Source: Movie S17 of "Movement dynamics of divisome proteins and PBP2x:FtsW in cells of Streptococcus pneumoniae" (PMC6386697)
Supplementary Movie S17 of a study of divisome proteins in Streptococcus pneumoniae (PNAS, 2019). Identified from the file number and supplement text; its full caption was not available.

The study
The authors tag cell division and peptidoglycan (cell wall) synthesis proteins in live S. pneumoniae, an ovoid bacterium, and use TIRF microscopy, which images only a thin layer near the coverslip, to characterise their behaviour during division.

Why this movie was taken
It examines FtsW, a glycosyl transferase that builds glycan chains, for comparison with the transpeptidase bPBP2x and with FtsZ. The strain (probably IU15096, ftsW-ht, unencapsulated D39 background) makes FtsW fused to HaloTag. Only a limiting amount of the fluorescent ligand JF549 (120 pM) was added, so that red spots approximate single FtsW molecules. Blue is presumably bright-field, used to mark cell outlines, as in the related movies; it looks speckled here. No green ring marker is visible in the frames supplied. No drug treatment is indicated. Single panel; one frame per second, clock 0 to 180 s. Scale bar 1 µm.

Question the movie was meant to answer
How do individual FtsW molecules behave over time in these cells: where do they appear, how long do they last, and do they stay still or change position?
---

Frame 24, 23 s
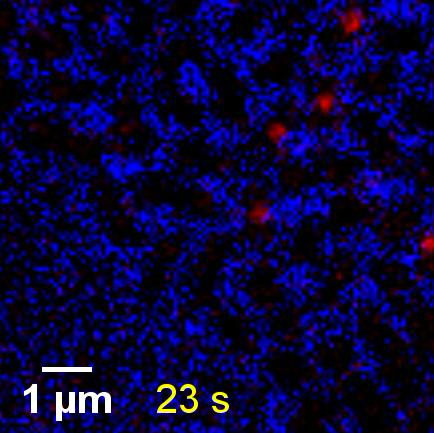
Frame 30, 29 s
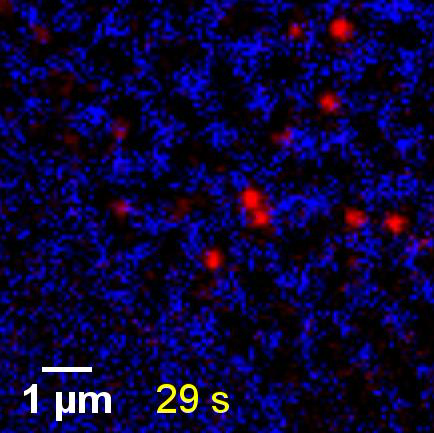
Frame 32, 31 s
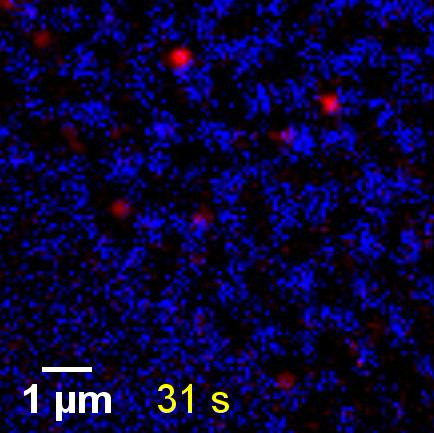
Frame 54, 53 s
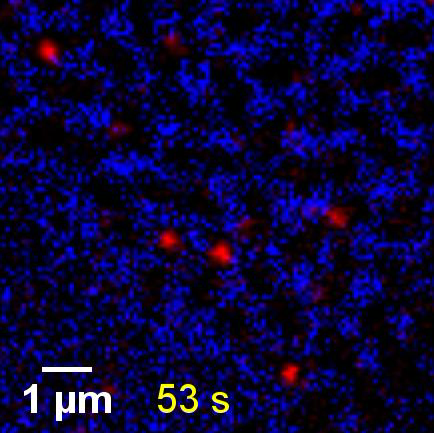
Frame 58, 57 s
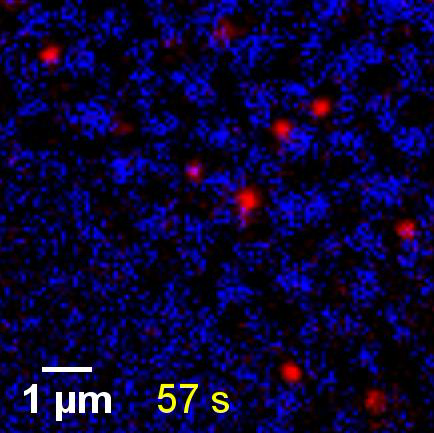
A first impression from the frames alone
Fast FtsW visits at mid-field fall on a narrow band, as if mobile molecules are confined to a septum. Seen: signals at 23, 25, 29, 30, 56, 57, 61, 62, 64, 72, 77, 87, 102, 169 and 174 s lie mostly along one slightly tilted strip, roughly 0.8 µm long and only about 0.1-0.2 µm wide by eye. The close pair at 29 s, the two-lobed signal at 56 s, the oval at 62 s and the separated pair at 87 s are all stretched along the same direction. The summary instead describes brief visits as scattered over broad patches. Inference: here the non-processive FtsW may shuttle back and forth along the division zone, neither roaming the membrane nor being carried steadily. That would be a third state between free diffusion and transport: septum-bound but not synthesising. Repeated short captures along a ring would look similar.

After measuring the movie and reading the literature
Fast FtsW visits fill the cell, not septum
In the one cell the reader singled out, the quick, non-travelling appearances of the cell-wall enzyme FtsW spread widely and along the cell's length, which fits ordinary wandering in the membrane and not a new state held at the division site.

Two limits come first. The movie has no septum marker, and at one frame per second the steps of a wandering molecule are not resolved. The claim can therefore be tested by shape and direction, but not by mechanism.

In dividing pneumococci, FtsW molecules either run steadily around the septum or appear briefly and vanish. The reader saw brief visits lining up on a narrow strip and proposed a third state: held at the septum, mobile, not building wall. That predicts a thin line across the cell. Free wandering should fill the cell's contact with the glass.

The reported patch is real: 81 spots over 73 of 181 frames. But it is wide. Scatter is 255 by 148 nm, with a 5-95% width of about 470 nm. The narrow tilted look comes from the 15 listed still frames, whose ratio random subsets match 4.5% of the time. That is an unusual draw, but the full data overrule it. The method sees thin lines: a synthetic one came back 7.5 nm wide, and 9 of 9 moving FtsW tracks are 12-21 nm wide.

Direction agrees. The 9 moving tracks cross their dark cell bodies at 73-90°. The disputed patch lies within 3-4° of its body's long axis, which is the reader's own refutation condition. In movie S16, with clear outlines, partner bPBP2x spots spread about as widely as the body in 3 of 3 well-filled cells, and 4 of 4 moving tracks run crosswise.

Some results do not help. Across the field only 7 of 15 patches align with their bodies, and 2 lie crosswise; most angles are too uncertain to use. Two patches are narrow, but one is mainly a faint fixed spot and the other nearly immobile. The disputed spots cover about three quarters of their body. I therefore claim this only for the reported patch.

The best-supported reading is ordinary wandering in the membrane of one cell; the mechanism is inferred. The paper already says so: Figure 9 notes that FtsW shows 'sporadic, diffusive movement around cells', and the text describes sporadic movement throughout the membrane. Figures 7F, 8C and S20 analyse only septal runs. A 2025 pneumococcal study reports diffusive FtsW again. Diffusion confined to the septum exists in print as a model for E. coli FtsI; this movie does not show it. One other small patch lies crosswise, but it is 86 nm wide with 24 spots and one of 15 looked at.

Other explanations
1) Septum-confined, non-synthesising FtsW shuttling along a ring (the reader's idea). For: the patch is elongated. Against: parallel to the cell, too wide, 171 nm rms steps across it. About 2%.
2) Repeated short captures along one ring. Predicts a thin crosswise line; same failures. About 2%.
3) The dark shape is a gap or two side-by-side cells, so a vertical septum is possible. Against: 9 of 9 moving tracks cross such dark shapes at 73-90°. Width would still be unexplained. About 4%.
4) Artefact (drift, channel shift, clipping, repeated frames, dye on glass). No repeated frames, steady red level; small registration shift, tracks 12-21 nm wide. Clipping at 255 barely moves fitted positions. About 2%.
The two-lobed signals (29, 56, 62 s) are probably two molecules, or one moving within the exposure; this was not tested separately.

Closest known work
PMC6386697 (source, opened): nearest. Same strain and behaviour, diffusive FtsW around cells; it has no localisation map. What is left as new is only the measured shape of one patch, which changes no conclusion.
PMC12214887 (opened by passages): S. pneumoniae FtsW and PBP2x move directionally at about 19.8 nm/s and show 'diffusive behavior along the membrane'. Same species and phenomenon; no shape measurement in the passages read.
PMC7840769 (opened by passages): E. coli model in which weakly bound FtsI diffuses randomly along the septum, treated as quasi-one-dimensional. Nearest printed form of the reader's third state; a model, another species.
PMC10994846 (opened by passages): S. aureus FtsW-HT, one directionally moving population.
PMC9525312 (abstract only): two FtsWI tracks in E. coli. PMC8085133 could not be opened.

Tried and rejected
Stricter detection: the patch narrows to 109 nm minor SD (n=48) but stays at 93-100° and far wider than tracks. Field-wide alignment of patches with bodies: 7 of 15 within 20°, 5 patches at 41-63°, not counting the nearly immobile one, and 2 at ≥70° (p=0.03); too weak, not claimed. First sm16/sm09 pass picked up background as 'patches'; replaced for sm16 by a stricter cut within outlines. Uniform filling of the same footprint gives the reader's ratio in 4.7% and its minor width in 2.6% of 18-spot draws: the reader's subset is somewhat unusual, which goes mildly against pure chance sampling, but the full 81 spots contradict a narrow band. The bodies at (181,59) and (285,131) also contain tracks, so their patches may include track remnants.

